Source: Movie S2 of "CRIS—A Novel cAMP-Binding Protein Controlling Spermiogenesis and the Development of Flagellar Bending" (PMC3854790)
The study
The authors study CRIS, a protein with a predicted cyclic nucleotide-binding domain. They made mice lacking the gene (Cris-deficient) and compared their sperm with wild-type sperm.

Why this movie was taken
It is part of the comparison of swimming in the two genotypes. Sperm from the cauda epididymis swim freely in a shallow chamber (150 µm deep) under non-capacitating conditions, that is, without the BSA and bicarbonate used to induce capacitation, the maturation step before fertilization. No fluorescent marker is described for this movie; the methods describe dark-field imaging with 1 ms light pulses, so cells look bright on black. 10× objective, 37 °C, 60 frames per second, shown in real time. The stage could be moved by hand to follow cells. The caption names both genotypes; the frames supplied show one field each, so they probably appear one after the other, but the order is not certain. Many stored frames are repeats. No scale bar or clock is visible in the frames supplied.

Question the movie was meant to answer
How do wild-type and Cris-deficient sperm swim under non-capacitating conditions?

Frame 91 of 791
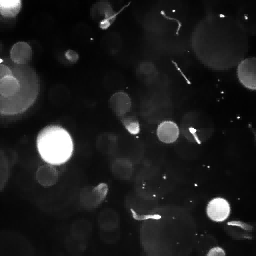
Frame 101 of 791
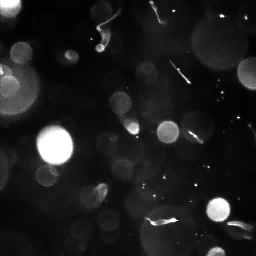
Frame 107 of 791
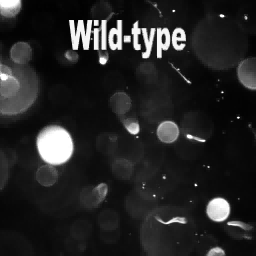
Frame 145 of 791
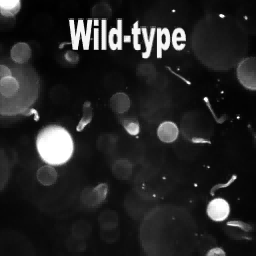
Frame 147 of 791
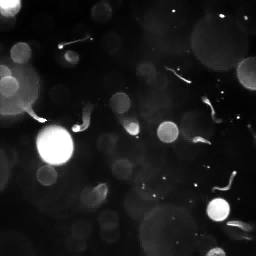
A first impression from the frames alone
Head-anchored wild-type sperm pivots steadily in one direction around its attachment point. Seen: the head keeps almost the same position relative to the neighbouring disc, while the tail axis turns in one sense. The thin end points up and left of the head at first, lies level near frame 271, and points down and left by 311-331. By eye the total turn is roughly 70 degrees. It looks faster after about frame 209, following the crossing by another sperm around 171-209. The rigid cells nearby do not rotate, so this is not camera or stage rotation. The notes recorded tail waving but not this net rotation. Established: in tethered sperm of other species, steady pivoting reflects an asymmetric beat. Inference: even an uncapacitated wild-type flagellum that looks nearly straight and shallow-beating carries a persistent one-sided bias. Bias alone would then not distinguish the mutant; its size or its failure to be averaged out would.

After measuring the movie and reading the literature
Stuck sperm slowly pivots around its head
One normal mouse sperm stuck by its head swings slowly in one direction, a behaviour already described in stuck mouse sperm; whether a lopsided tail beat drives it could not be measured in this cell.

The reader saw a nearly straight wild-type sperm, held by its head, swing slowly round. The swing is real. Following head and tail in every kept frame, the tail axis turns 74 degrees counter-clockwise on screen between frames 89 and 327, while the head keeps its place beside a bead cluster. The stage pans, but the field does not rotate: the direction from beads to a bright disc moves by half a degree. Two rigid stuck cells drift about a fifth as fast, in opposite senses. A sperm that crosses at about 153-183 causes no jump. The reported speeding up is only half right: the cell starts at 0.44 degrees per frame, slows to about 0.2, then returns to 0.44. A second beating stuck cell turns the same way, but its track is noisy and then lost.

The cause is not shown in this cell. Its beat is too small in the image; tail bend averages about one degree and is indistinguishable from zero in the first stretch, while the cell was turning. A one-sided beat is therefore an inference. The tethered sperm in Movies S4 and S5 give mixed help. Both pivot steadily before intracellular Ca2+ is buffered by a UV flash and nearly stop, or reverse slowly, after it: 4 of 4 time windows on each side, in one wild-type and one mutant cell. The authors' asymmetry index falls at the same flash (Fig 6F,G). Yet my own bend measures do not predict the pivot: they have the same sign in two cells that turn opposite ways, and distal bend grows after the flash as turning slows. Head orientation and a flash-only control are missing. A beat asymmetry remains the likeliest cause at about 65%; out-of-plane beating near the glass or attachment geometry is a serious rival.

None of the behaviour is new. Head-tethered mouse sperm were reported to 'spin' around the attachment in 2014, with direction set by which cheek faces the viewer (PMC4354980). That paper shows spinning in medium without added Ca2+, a caution against treating pivot as a plain Ca2+ readout. Human tethered sperm turn at a smoothly varying rate tied to a second harmonic (PMC5680276). The source text calls the wild-type beat symmetrical, but Figs 5C and 6G plot a small positive mean index of about 0.2 rad, against 0.6-0.8 in mutant, so the idea that size rather than presence of bias separates the genotypes is already in its plots. What remains is one unstated detail, pivot slowing at the flash, in one cell per genotype.

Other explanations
1. Torque from out-of-plane (chiral) beating near glass, or off-centre attachment: about 25%. For: in-plane bend barely measurable here; bend measures do not track pivot in S4/S5. Against: pivot changes at the flash within one attachment in 2 of 2 cells, which a fixed geometry alone does not predict; different cells from the focal one, and the flash itself or a change in attachment is uncontrolled.
2. Second-harmonic (temporal) asymmetry instead of mean curvature, a sub-case of beat asymmetry: plausible from human sperm (PMC5680276); would fit the failed mean-bend tests; not tested.
3. Push by the passing sperm: about 3% for the turn as a whole. Against: turning before and after, step of only +4 deg. An effect on rate cannot be excluded.
4. Camera rotation or flow: about 2%. Against: bead-disc direction SD 0.27 deg; turning precedes the pan; two rigid cells drift in opposite senses.

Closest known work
Nearest: PMC4354980 (opened; mouse, 2014). Many head-tethered mouse sperm rotate around the attachment site ('spinning'); tethering blocks rolling; direction follows which cheek faces the viewer; some do not spin; the spinning examples were in medium without added Ca2+. Same: species, head attachment, one-way turn. Differs: medium, resolution, head orientation known there. That spinning occurs without added Ca2+ is a caution against reading pivot as a simple Ca2+ readout.
PMC5680276 (opened; human, 2017): head-tethered sperm revolve at 0-0.5 Hz with smoothly varying rate, correlated with second-harmonic intensity in 35 cells. Same: smooth variable pivot. Differs: species, mechanism measured.
PMC3854790 (source, opened): plots the asymmetry.
Left as new: nothing in the focal observation; only the unstated pivot slowing at the flash in S4/S5, one cell each.

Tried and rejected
Contact-triggered speed-up: rejected, opening rate equals late rate. Mean tail bend as predictor of pivot: weak in the focal cell and came out against in S4/S5 with two versions of the measure. A third stuck cell beside the white disc: tracker lost it; looks unturned by eye in the stabilised sheet, not counted. Tethered cells in mutant S2 and in S3: crowded, overlapping or out of focus, not counted.

